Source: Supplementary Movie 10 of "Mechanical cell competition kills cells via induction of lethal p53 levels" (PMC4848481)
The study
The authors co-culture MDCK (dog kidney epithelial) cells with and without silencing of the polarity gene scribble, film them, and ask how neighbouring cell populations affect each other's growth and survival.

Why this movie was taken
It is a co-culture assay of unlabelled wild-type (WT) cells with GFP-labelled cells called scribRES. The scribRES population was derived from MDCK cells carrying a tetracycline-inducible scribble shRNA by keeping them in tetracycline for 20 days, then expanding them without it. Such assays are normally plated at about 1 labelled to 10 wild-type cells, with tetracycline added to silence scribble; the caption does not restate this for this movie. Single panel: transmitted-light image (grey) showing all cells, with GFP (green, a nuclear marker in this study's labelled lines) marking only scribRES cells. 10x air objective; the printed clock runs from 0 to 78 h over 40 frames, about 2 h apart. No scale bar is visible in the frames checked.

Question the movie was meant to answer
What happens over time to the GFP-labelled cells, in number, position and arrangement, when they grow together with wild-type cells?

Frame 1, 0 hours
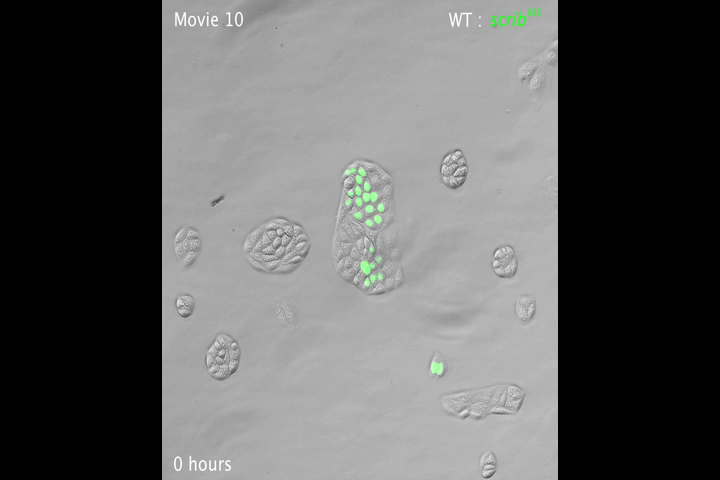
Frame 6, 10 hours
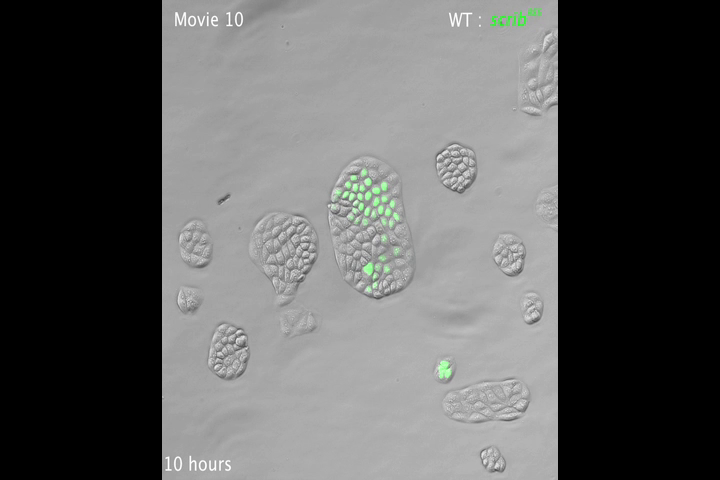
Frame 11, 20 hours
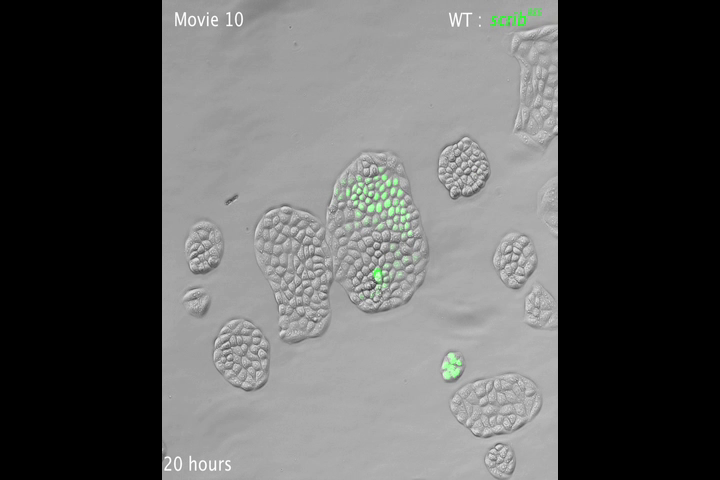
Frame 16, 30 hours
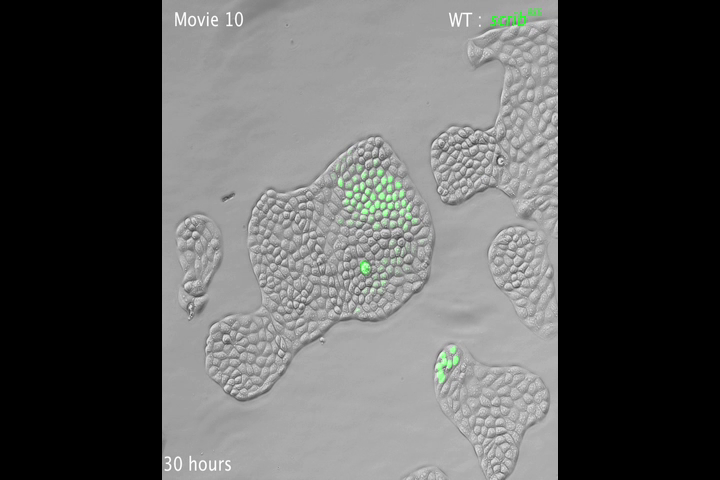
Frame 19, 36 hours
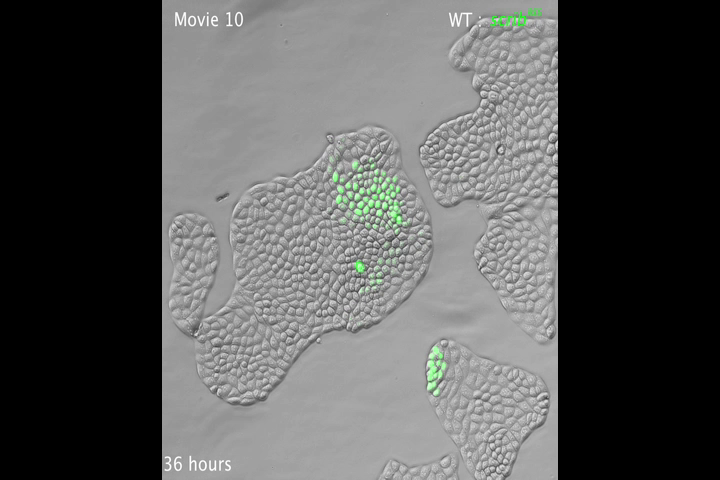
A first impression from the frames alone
ScribRES fate differs by group: large patch keeps growing, small cluster plateaus, dim group barely expands. By the note estimates, the upper patch rises from about 16 to 180 nuclei and still grows after 56 h. The separate cluster goes from 2 to about 25 and then plateaus with rounded cells at its side. The dim group goes only from about 8 to 15-20. The overall increase is dominated by one patch, so it could hide mild competition in smaller groups, which have more border per cell. Other explanations are clonal differences in scribble recovery, late or early crowding, or uneven GFP detection. With three groups this is only a hypothesis.

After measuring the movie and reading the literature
Unequal late growth among three labelled cell groups
Three groups of competition-resistant scribble-silenced cells multiplied at the same pace for about a day beside wild-type cells; later the one large patch kept growing while the visible numbers of the two small groups levelled off, for a reason this single film cannot settle.

This film cannot show that small groups suffer hidden competition: it has three labelled groups, one field and no enclosed labelled wild-type clones.

What is seen is simpler. All three of three scribRES groups grow alike for about a day: by 26 h the patch goes from 16 to 62 nuclei, the dim group from 6 ordinary nuclei to about 22, the separate cluster from 2 to 8. The dim group was already intermixed with unlabelled cells. Over the whole film the tiny cluster rises 12-15-fold and the patch about 10-fold, so the first reader's contrast partly compares absolute numbers from unequal starts.

Later they part. From 54 to 76 h the patch rises from 102 to 164 nuclei, and by a similar ratio at all three thresholds, while the cluster stays at about 25-30 and its area is flat. Visible dim nuclei stop rising at 26 h. If every visible cell had kept the patch's rate, such stalls would be unlikely, but that model ignores fading and miscounting.

For the dim group this matters. Its median GFP falls from 75 to 27 by 26 h and its count is then 23 or 8 depending on threshold. Its plateau may be unseen cells. Against that, its brighter nuclei do not increase either. Domes after 66 h also blur and hide cells.

The cluster's stall is better grounded. It begins about when the gap beside it closes, and one or two rounded green cells appear and vanish. The paper reports that ordinary scribKD clones die efficiently only when surrounded, so incomplete resistance is possible. But three unlabelled islands in the field range from no growth to about five-fold in 26 h, and two unlabelled boxes change by 0.99 and 1.29 in the late period, so spread also occurs without the label.

My first proposal, crowding, went against the measurement. Density of all cells is highest or tied highest in the patch at eight of eight times, and green spacing is tightest there. The cause of the late split is therefore untested.

The source prints this field without group counts (Supplementary Fig. 3d); its Fig. 3 adds only expression data. The reviews could not be read. A model of this cell pair already links loser fate to density and colony size.

Verdict: early equality and late patch-cluster divergence stand for these groups only. Many enclosed scribRES and wild-type clones of matched size, with stable label and tracked deaths, are needed.

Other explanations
1. Mild competition linked to size or wild-type border (the reader's idea), about 12%.
For: 2 of 2 small groups stall late while the patch does not, in spite of denser surroundings; the cluster's stall begins about when the gap beside it closes (frames 29-31); one or two rounded green cells next to it.
Against: the dim group, intermixed from the start, still grew about 3.7-fold by 26 h; the tiny cluster has the largest whole-film fold rise; no collapse like scribKD; n = 3. Border fraction was not measured.
2. Label loss or uneven detection as a major contributor to the dim plateau, about 65%; it does not apply to the cluster before 64 h.
For: threefold fading, threshold dependence.
Against: brighter dim nuclei (threshold 30) also do not rise: 8, 9, 7, 6 at 26, 54, 64, 76 h, though they could be fading too.
3. Clonal differences in scribble silencing or fitness, about 15%; untested. The blot is a bulk sample.
4. Mechanical crowding alone, about 5%: the density measurement went against it.
5. Dome lifting or extrusion as a late contributor, about 15%: domes lie near the groups, but both stalls begin before the large domes of 66 h on.
Contributors can overlap, so figures do not sum to 100.

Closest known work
Nearest opened: PMC4848481 (source): same field; reports resistance and, for scribKD, that enclosure decides fate. Left as new: per-group counts for scribRES, equal early and unequal late.
PMC8137148 (opened, passages): model of MDCK wild-type/scribble competition; death depends on local density in mechanical competition, and simulated time to elimination rises with loser colony size in biochemical competition. Same size idea; losers rather than resistant cells, simulated.
PMC4511643 (opened, passages): 2 of 169 MDCK subclones behaved as losers with parental cells. Same point on clonal variation; different cells and assay.
PMC7174381 (abstract only): model of colony growth slowing under contact inhibition.

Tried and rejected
- Total green area as growth: domes inflate it.
- Automatic cluster counts: saturation; the 24 in frame 40 includes false peaks in a dome.
- Texture areas of islands: islands merge.
- Automatic island counts: the detector marks empty background, so eye counts are used; in confluent tissue its marks follow cells.
- Crowding as ranking cause: went against it, by green spacing and all-cell density.
- Movie 5 as control: one GFP wild-type clone 36 to 85 from frame 1 to 40, others merge or drift; no enclosure.
- A search for a neighbourhood-proliferation paper returned nothing relevant.

